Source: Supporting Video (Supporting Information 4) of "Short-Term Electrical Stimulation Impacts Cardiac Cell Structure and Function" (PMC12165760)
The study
The authors build a low-cost lid with carbon electrodes for standard 6-well plates, use it to give electrical pulses (2 ms, 1 or 2 Hz) to flat cultures of human heart cells for 3-4 days, and test what this does to cell structure and function.

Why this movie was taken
It is an example of the phase videos used to measure contractile function with the ImageJ plugin MUSCLEMOTION. The cells are WTC cardiomyocytes, made from human induced pluripotent stem cells and grown as a monolayer on Matrigel-coated plastic, after 3 days of stimulation; whether at 1 or 2 Hz is not stated. Stimulation was paused for 1 h for imaging, on a heated stage. The line carries a calcium reporter (GCaMP-6F), but this is a grey phase video and does not show calcium. Single panel, 500 frames, no printed clock or scale bar. The methods give at least 33 frames per second and regions of 100 × 100 µm; the exact rate for this file is not stated.

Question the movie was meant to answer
Does the cell layer move during the recording, and if so, where, how much and with what timing?

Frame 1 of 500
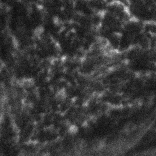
This is a confluent sheet of human iPSC-derived cardiomyocytes on Matrigel-coated plastic. In such cells an action potential opens L-type calcium channels, the entering calcium releases more from the sarcoplasmic reticulum, and calcium binding to troponin lets myosin pull on actin until SERCA and the sodium-calcium exchanger clear it. Gap junctions normally pass excitation between neighbours, and adhesions hold the sheet to its rigid base, so each beat should appear as a brief local shortening and recoil rather than a lasting change of shape. Because pacing is paused, any beat here would have to be spontaneous, as is common in immature iPSC-derived cells with pacemaker-like activity. The recording asks whether three days of stimulated culture leaves a layer that contracts, and with what extent and timing.

In this small region the cells are packed with refractile granules and short strands, probably organelles, lipid droplets and cell margins, while a smoother, curved band along one side may be a cell edge or aligned fibres. Neither sarcomere striations nor individual cell borders can be identified with confidence. The layer looks continuous and attached, but a single frame cannot say whether it is resting or mid-contraction; the granules serve as natural markers for later displacement.

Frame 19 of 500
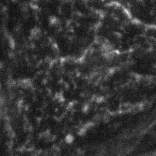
The sheet probably finishes relaxing from a spontaneous beat and then rests. Between the first frame and frame 4 the granules shift quickly, creep the last micrometre or so by about frame 10, and then hold the same positions through frame 19. The shift differs across the cells: a round granule near the lower margin moves about 7 µm if the field spans 100 µm, among the farthest, mostly downward; granules toward the upper left move sideways, and a bright junction-like point in the upper middle barely moves. This spreading away from a nearly still area fits shortened cells lengthening, and argues against a stage jump, which would move everything equally. Strands in the lower tissue also sharpen, perhaps as the thickened cells settle back into focus, although slowing motion alone would help.

Underneath, falling calcium would release cross-bridges, while titin and the stretched attachments restore length. The slow last part may be the final calcium removal or viscous drag. The long, flat hold looks like diastole, although a complete beat is needed to confirm which position is rest. The opening frame therefore now looks like a still-relaxing state.

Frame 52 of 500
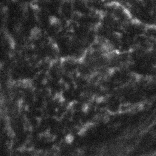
The sheet completes one full twitch and returns to rest, which confirms that the held position is diastole and the opening frame caught the end of an earlier beat. The cells are still at frame 25, start to shorten at about 28–29, are most shortened at 33–34, already relaxing at 35 and within a micrometre of rest by 41, where they settle through 52. The round granule near the lower margin is pulled about 8.6 µm (if the field spans 100 µm), mostly upward; upper-left granules move right and the upper-right strand slightly left, so tissue converges on the upper middle. Texture in the lower tissue softens at peak shortening, while that around the near-still area does not, so the shortening cells probably thicken and carry some layers out of focus.

With pacing off, a spontaneous action potential likely triggered calcium release and cross-bridge cycling, then calcium removal and elastic recoil. The near-exact return suggests the attachments hold. The twitch lasts about 15 frames, and the two relaxations are about 35 frames apart: at 33 frames per second, under 0.5 s and roughly one beat per second, or faster at a higher frame rate.

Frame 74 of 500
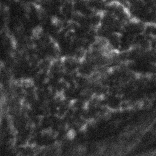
The sheet fires a second spontaneous twitch and is caught partway through relaxation. The cells stay in diastole through frame 63, are strongly shortened by 67, reach peak shortening at about 69–70 and have recovered more than half of it by 74. The round granule near the lower margin is pulled about 7.5 µm, then 8.6 µm, and is now about 3 µm from rest, if the field spans 100 µm. This matches the previous beat in size and again converges on the upper middle, where the texture stays clear while parts of the lower tissue soften. Such repeatability suggests the same contractile units and attachments are engaged each time.

The quick onset fits rapid calcium release and cross-bridge recruitment; the partial return suggests calcium clearance and elastic recoil are under way. Successive onsets lie about 36 frames apart, consistent with the earlier spacing, so probably a regular pacemaker, local or conducted from outside this region, drives the beating.

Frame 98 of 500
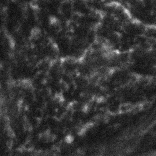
The sheet completes its relaxation and then rests in diastole through frame 98. The round granule near the lower margin, still about 3 µm short of rest at frame 74 (if the field spans 100 µm), covers most of that by frame 78. Only a few tenths of a micrometre remain by 82, and after that it is essentially still. The upper-left granules slip back outward while the junction-like point in the upper middle hardly moves, reversing the convergence of the beat.

Relaxation is therefore fast first, with a small, slower tail. The fast part fits cross-bridges detaching as SERCA and the sodium-calcium exchanger lower calcium; the tail may be the last calcium removal or viscous drag in the cells and their adhesions, but phase images cannot separate these.

No new twitch appears in this flat hold. Given the earlier spacing of about 36 frames, the next beat should begin by about frame 101 if the rhythm is regular.

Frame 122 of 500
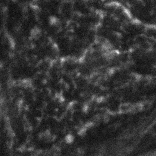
The sheet fires its next spontaneous twitch within the predicted window and is back in diastole by the end. Shortening begins at about frame 100: the round granule near the lower margin is pulled about 6.5 µm by 102 and 8.5 µm by 105–106, is only about 2.5 µm from rest at 110, and has essentially returned by 114 (if the field spans 100 µm). It then stays put through 122. This beat starts about 36 frames after the last, so rhythm, size and relaxation speed all repeat. This strengthens the case for a steady pacemaker that calcium handling keeps up with, leaving no visible build-up of resting tension.

The granule's sideways pull peaks at about frame 103 and is already falling while its upward pull continues to 106. Differently oriented myofibrils or neighbouring cells therefore do not peak exactly together. In other hiPSC-cardiomyocyte sheets excitation travels at about 0.2 m/s [PMC7511828], which would cross this field in under a millisecond, so conduction delay inside it is an unlikely cause and no conduction direction can be read.

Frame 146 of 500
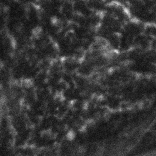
The sheet rests through frame 134, then fires another spontaneous twitch, and at frame 146 it is most of the way through relaxation. The round granule near the lower margin is pulled about 7 µm by 138 and 8.5 µm by 142, and is about 2.5 µm from rest at 146 (if the field spans 100 µm). The short rod beside it blurs at peak shortening and only partly sharpens by 146, again as if thickening cells carry it out of focus.

These positions nearly match those 36 frames earlier. Since the granule moves over 1 µm per frame during early relaxation, the two beats probably agree in timing to about a frame. Regularity like this suggests one stable pacemaker, though whether it lies here or elsewhere in the sheet cannot be seen.

The sideways pull again peaks first, at about frame 140, and is declining by 142 while the upward pull is still at or near its maximum. Its recurrence makes chance unlikely, and favours a fixed feature of this patch, such as myofibril orientation, uneven adhesion or neighbours that peak at slightly different times.

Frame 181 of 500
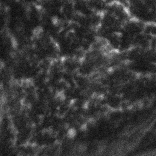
The sheet finishes relaxing, rests in diastole from about frame 152 to 169, then fires another spontaneous twitch and is about halfway through relaxation at frame 181. The round granule near the lower margin is pulled about 8 µm by 175, peaks at about 8.6 µm near 177 and is still about 4 µm from rest at 181 (if the field spans 100 µm). The onset falls about 36 frames after the last, so the pacemaker rhythm and twitch size hold, and the flat diastole shows no sign of incomplete relaxation.

The granule's path adds something new. At 181 it has lost nearly two thirds of its sideways pull but only about half of its upward pull, so the component that peaked first also recovers first, and the granule traces a loop. Synchronous shortening with simple elastic recoil would retrace one line. Fixed myofibril orientation alone, suggested earlier, is therefore not enough. Neighbouring cells probably differ in calcium or contraction kinetics, or in how firmly they hold the base, and viscous drag could contribute. In hiPSC-cardiomyocyte sheets on rigid glass or plastic, uneven adhesion is reported to give multiphasic local motion even where action potentials are identical [PMC9299844].

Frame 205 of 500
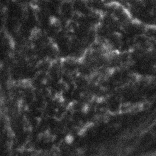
The sheet finishes relaxing and settles into diastole, still at rest at frame 205. The round granule near the lower margin covers almost all of its remaining 4 µm by frame 185, is about 0.7 µm from rest there, and creeps to within about 0.3 µm by 190 before lying still (if the field spans 100 µm). Upper-left granules slip outward while the junction-like point hardly moves, as in earlier beats.

At 185 the granule's sideways pull is almost fully released, whereas a little upward pull remains, which modestly supports the looped path and slightly out-of-phase contractile units. The rod beside it regains nearly all of its form by 185 and is only marginally crisper by 197, so the cells flatten along with this small tail rather than clearly after it.

The flat hold suggests calcium falls low enough between beats to release nearly all active tension. With a rhythm near 36 frames, the next twitch should start by about frame 210.

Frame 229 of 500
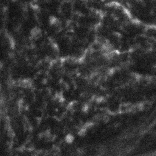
The sheet fires another spontaneous twitch, starting between frames 205 and 209 as predicted, and is back in diastole by about 221, where it stays through 229. The round granule near the lower margin is pulled about 5.5 µm by 209 and 8.5 µm by 213, is still about 4 µm from rest at 217, and has almost returned by 221 (if the field spans 100 µm). Its position at 217 matches that at 181, so the pacemaker again repeats at about 36 frames.

At 209 the granule has most of its sideways pull but only about 60% of its upward pull, and it returns along a more upward-weighted path. The loop therefore recurs, which favours contractile units slightly out of phase, with drag still possible.

The rod beside it stays distinct at 209, when the pull is larger, but is indistinct at 217. Vertical thickening and flattening may therefore lag in-plane shortening, though focus is only an indirect guide.

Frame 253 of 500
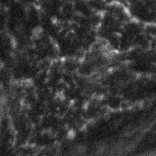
The sheet rests in diastole through frame 241, then fires another spontaneous twitch and at 253 is more than halfway through relaxation. The round granule near the lower margin is pulled about 6 µm by 245 and 8.6 µm by 249, and is about 3.5 µm from rest at 253 (if the field spans 100 µm). These values match the last beat 36 frames earlier to within about a frame of motion, so pacemaker timing and twitch size hold.

The loop recurs too: at 245 the granule has over 80% of its sideways pull but only about 65% of its upward pull, and at 253 the upward part again persists longer. This still fits contractile units slightly out of phase, with drag possible.

The rod again fades late, but the star-shaped cluster and fine strand nearby already blur at 245 and partly sharpen by 253. The suggested lag in vertical thickening is therefore probably local to the rod's cell, not a property of the whole sheet.

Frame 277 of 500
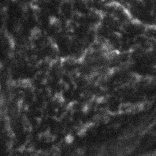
The sheet completes its relaxation and then rests in diastole through frame 277. The round granule near the lower margin, still about 3 µm from rest at frame 253 (if the field spans 100 µm), is within roughly half a micrometre by 257 and essentially still from 261. Upper-left granules slip left and the upper-right strand slips slightly right and down while the junction-like points in the upper middle barely move, so the tissue spreads back out from the same near-still area. Fast relaxation with a small tail again fits calcium removal, cross-bridge detachment and elastic recoil.

The rod beside the granule is already well defined by 257, with no clear sharpening afterwards. This weakens the earlier suggestion, from around frames 185–197, that cells keep flattening after they lengthen.

The flat hold shows no extra beats or creeping tension. If the pacemaker keeps its 36-frame rhythm, the next twitch should begin by about frame 281.

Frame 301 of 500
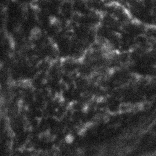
The sheet fires another spontaneous twitch, starting just after frame 277 as predicted, and is back in diastole by about 293, where it holds through 301. The round granule near the lower margin is pulled about 7 µm by 281 and 8.5 µm by 285, is about 2 µm from rest at 289, and has all but returned by 293 (if the field spans 100 µm). Compared with 36 frames earlier, this beat is slightly further along, by less than a frame of motion. The pacemaker is therefore steady to about the sampling limit, with no loss of twitch size.

At 281 the sideways pull has reached about 90% of its peak but the upward pull only about three quarters, and by 285 the sideways pull is falling again, which supports slightly out-of-phase units, with drag possible.

The hazy patch beside the upper-middle junction-like point brightens and broadens at 281–285, then fades, but the whole layer brightens by about an eighth with each shortening. Cells probably thicken across the field as myosin shortens them, rather than only where tissue converges, although phase brightness does not measure thickness directly.

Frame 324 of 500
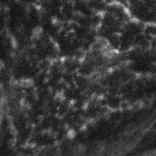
The sheet rests in diastole through frame 313, then fires another spontaneous twitch and at 324 is more than halfway through relaxation. The round granule near the lower margin is pulled about 5.5 µm by 316 and 8.5 µm by 320, and is about 3.5 µm from rest at 324 (if the field spans 100 µm). These samples fall 35 frames after the last beat's and look slightly earlier in the twitch, as a 36-frame pacemaker rhythm predicts.

Onset falls between 314 and 315, and the granule's steepest rise is about 3 µm per frame, against about 2.4 for its steepest return, near 324. Calcium release and cross-bridge recruitment therefore probably act faster than calcium removal and detachment, as is typical of cardiomyocytes. The sideways-first loop recurs.

At 320 part of the rod fades while a fine diagonal strand below the upper-middle hazy patch becomes clearer. Motion blur alone would not sharpen anything, so thickening cells probably shift different layers through focus.

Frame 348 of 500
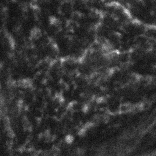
The sheet finishes relaxing and is in diastole from about frame 332 to 348. The round granule near the lower margin, about 3.5 µm from rest at frame 324 (if the field spans 100 µm), is within about half a micrometre by 328 and essentially still from 332. Its early return averages roughly 0.7 µm per frame before this short tail, as expected if calcium removal and cross-bridge detachment release most tension quickly. Upper-left granules slip outward and the upper-right strand slips right and down, while the junction-like points hardly move.

The line between those points, broken into spots at 324, is nearly continuous by 328. It may be a cell border returning to focus as shortened neighbours flatten, though phase contrast cannot identify it. The rod reforms as quickly, with no delayed sharpening.

No extra or early beat interrupts the hold, so a 36-frame pacemaker rhythm remains consistent, with the next onset due around frame 349–352.

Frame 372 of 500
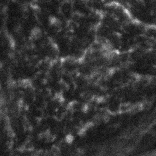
The sheet fires another spontaneous twitch within the predicted window and is resting again from about frame 364 to 372. The round granule near the lower margin is pulled about 6 µm by 352 and 8.5 µm by 355–356, is about 3 µm from rest at 360, and is within half a micrometre by 364 (if the field spans 100 µm). Nearly the same sequence began at frame 102, seven beats earlier, so the pacemaker averages just under 36 frames per beat with no visible loss of twitch size. At 33 frames per second that would be about 55 beats per minute.

At 352 the granule has about 85% of its peak sideways pull but only two thirds of its upward pull; the sideways pull peaks at about 354 and is already falling while the upward pull peaks at 355–356. At 360 about 70% of the sideways but only just over 60% of the upward pull has been released. The sideways component therefore runs ahead through the whole twitch, in shortening and in relaxation alike.

The smooth band along the lower margin brightens strongly at 352–356 and darkens by 360. It probably thickens or tilts with the beat, either contracting itself or passively loaded by its neighbours.

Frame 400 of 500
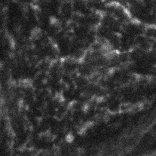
The sheet rests in diastole through frame 385, then fires another spontaneous twitch, and this time its very start is caught. The round granule near the lower margin has moved only about 1.3 µm at 386. It is pulled about 8.7 µm by 391, is still about 4.5 µm from rest at 395, and is within half a micrometre at 400 (if the field spans 100 µm). The onset comes about 36 frames after the previous one, so pacemaker rhythm and twitch size hold.

At 386 the granule has about a quarter of its peak sideways pull but only about 10% of its upward pull, and at 395 it has released about 60% of the sideways but only about half of the upward pull, so the sideways component again leads both ways. Also at 386, much of the tissue above the granule and along the left dips about 0.5–1 µm toward the lower margin before being drawn inward by 391. Earlier beats open with the same dip, so it is not chance. Cells near the lower margin probably shorten slightly first, or tissue beyond the field pulls briefly, before the stronger inward pull takes over; a change of height could also mimic a little of it.

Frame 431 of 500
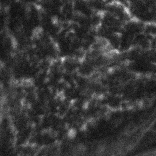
The sheet rests in diastole from frame 405 to 421, then fires another spontaneous twitch and is about halfway through relaxation at 431. The round granule near the lower margin is pulled about 8.5 µm by 426 and is still about 4 µm from rest at 431 (if the field spans 100 µm). It was similarly placed at 181, seven beats earlier, so the pacemaker averages about 35.7 frames per beat, with no visible loss of twitch size.

At 431 the granule has lost over 60% of its sideways pull and just over 50% of its upward pull, as in earlier beats, so relaxation is staggered slightly but reproducibly. At onset, around frame 422, the tissue above the granule again dips up to 1 µm toward the lower margin before turning inward.

Strands in the lower-left tissue move up with the granule at 426 and are partly back by 431, while the upper-middle junction-like points shift by little more than a micrometre. Shortening therefore still loads a broad area, probably through intact cell-cell and substrate adhesions.

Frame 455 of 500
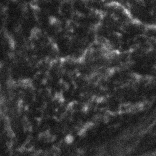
The sheet finishes its relaxation and then holds in diastole through frame 455. The round granule near the lower margin, still about 4 µm from rest at 431 (if the field spans 100 µm), is within about half a micrometre by 435 and essentially still from 439. That early return averages almost 0.9 µm per frame, so calcium removal and cross-bridge detachment still release tension about as fast as after earlier beats. Its remaining sideways and upward pulls at 435 are too small to test for staggered relaxation.

Upper-left granules slip outward by over 1 µm and the upper-right strand slips right and down, while the left-hand junction-like point hardly moves. The line between the junction-like points is continuous again by 435, as after the earlier beat.

No extra beat or creeping tension interrupts the hold. From the onset caught at 386 and a 35.7-frame rhythm, the pacemaker should fire next at about frame 456–458, so rest at 455 fits.

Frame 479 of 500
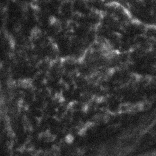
The sheet fires its next spontaneous twitch inside the predicted window and is back in diastole by about frame 475, where it stays through 479. The round granule near the lower margin is pulled about 5.3 µm by 459 and 8.7 µm by 463, is about 4 µm from rest at 467, and is within roughly 0.6 µm by 471 (if the field spans 100 µm). This closely repeats the sequence that began at 209, seven beats earlier, so the pacemaker still averages about 35.7 frames per beat, with no visible loss of twitch size.

At 459 the granule has about 75% of its sideways pull but only about 55% of its upward pull, and at 467 it has released over 60% of the sideways but just over half of the upward pull. The same sideways lead in both shortening and relaxation points to a fixed mechanical or kinetic difference between neighbouring contractile units.

Strands in the lower-left tissue are drawn up several micrometres at 463 and frame a dark pocket where a diffuse cluster normally sits; the shortening cells probably also thicken and shift layers through focus. The next onset is due around frame 492–494.

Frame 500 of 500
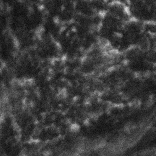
The sheet rests in diastole through frame 493, then fires its fourteenth spontaneous twitch, and the recording ends at peak shortening. The round granule near the lower margin is still at rest at 493 but has been pulled about 8 µm by 497 (if the field spans 100 µm), at up to about 3 µm per frame. That fits rapid calcium release and cross-bridge recruitment, with the pacemaker on schedule to within about a frame.

Total displacement crests near 8.6 µm at 499 and is little changed at 500, yet between 497 and 500 the granule loses about a fifth of its sideways pull while its upward pull holds or grows slightly. Some contractile units therefore already give way while others still shorten, whether they relax sooner or are stretched by stronger neighbours.

Across the movie, the layer beats regularly without pacing, every 36 frames or so, converging on the same near-still area without visible fatigue: peak displacement stays within about 0.1 µm from beat to beat. Without an unstimulated comparison, none of this can be credited to the stimulation.

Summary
The sheet of cardiomyocytes beats as a mechanically linked layer. In such cells an action potential releases calcium, myosin shortens the sarcomeres, and calcium removal and elastic recoil restore length; this movie shows only the mechanical result. Frame 1 catches the end of one twitch. Fourteen more then begin near frames 29, 65, 100, 136, 172, 208, 244, 279, 315, 351, 386, 422, 458 and 494, the last cut off at its peak. The interval averages 35.8 frames and varies by only about 0.2, roughly 1.1 s or 55 beats per minute at 33 frames per second, and faster at a higher rate. Each twitch peaks about 6 frames after onset and loses 90% of its displacement over about the next 7, with a small tail, followed by a flat diastole. Tissue converges on an almost still area and then spreads back. Rest and peak positions repeat throughout, so attachments and contractile machinery show no visible fatigue. Pacing was paused, so a spontaneous pacemaker, here or elsewhere in the sheet, probably drives the beats.

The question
Yes, the layer moves, rhythmically and across nearly the whole field, which starts to move within about a frame. The movie answers where and how much clearly in relative terms, and timing clearly in frames, but absolute values only partly, because scale and frame rate are not confirmed. The tracked round granule moves about 8.6 µm if the field spans 100 µm; the upper-left tissue moves 2–3 µm, and the upper-middle junction-like points about 1–2 µm. Frames 122 and 372 show the same resting state; 253 shows relaxation and 500 near-peak shortening. The kymograph shows all fourteen onsets, without skipped or extra beats. Force, calcium and any benefit of stimulation are not shown.

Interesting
1. The granule traces a loop in every complete beat: its sideways pull starts, peaks (about 2 frames early) and releases before its upward pull. Most of the tissue also dips up to about 1 µm toward the lower margin at each onset, before turning inward. Delayed activation within the field is unlikely, because reported conduction of about 0.2 m/s [PMC7511828] would cross it in under a millisecond. Neighbouring cells with different kinetics or adhesion are likelier: on rigid plastic, such sheets show multiphasic local motion despite identical action potentials [PMC9299844]. Drag may contribute. The loop is certain, its cause is not. Simultaneous GCaMP and displacement mapping at high speed, with sarcomeres labelled, on rigid and soft bases, could separate these.

2. The distance between the granule and the junction-like points shortens by about 12–14% from frame 122 to frame 500, whatever the scale, despite rigid plastic beneath. The upper cell layer may shear over its base, or adhesions there may be sparse. I am fairly sure of the strain and unsure of the reason. Imaging at several depths with labelled focal adhesions would test it.

3. The rhythm is steady to well within a frame and, at 33–36 frames per second, would be near 1 Hz. This may be an intrinsic pacemaker, or possibly a lasting effect of pacing: human stem-cell cardiomyocytes conditioned in three-dimensional culture adapted their own rate to the stimulus and kept it for up to two weeks [PMC4735644]. Whether that applies here is speculative. Frame timestamps, plus unstimulated, 1 Hz and 2 Hz cultures followed for hours after pacing stops, would decide.

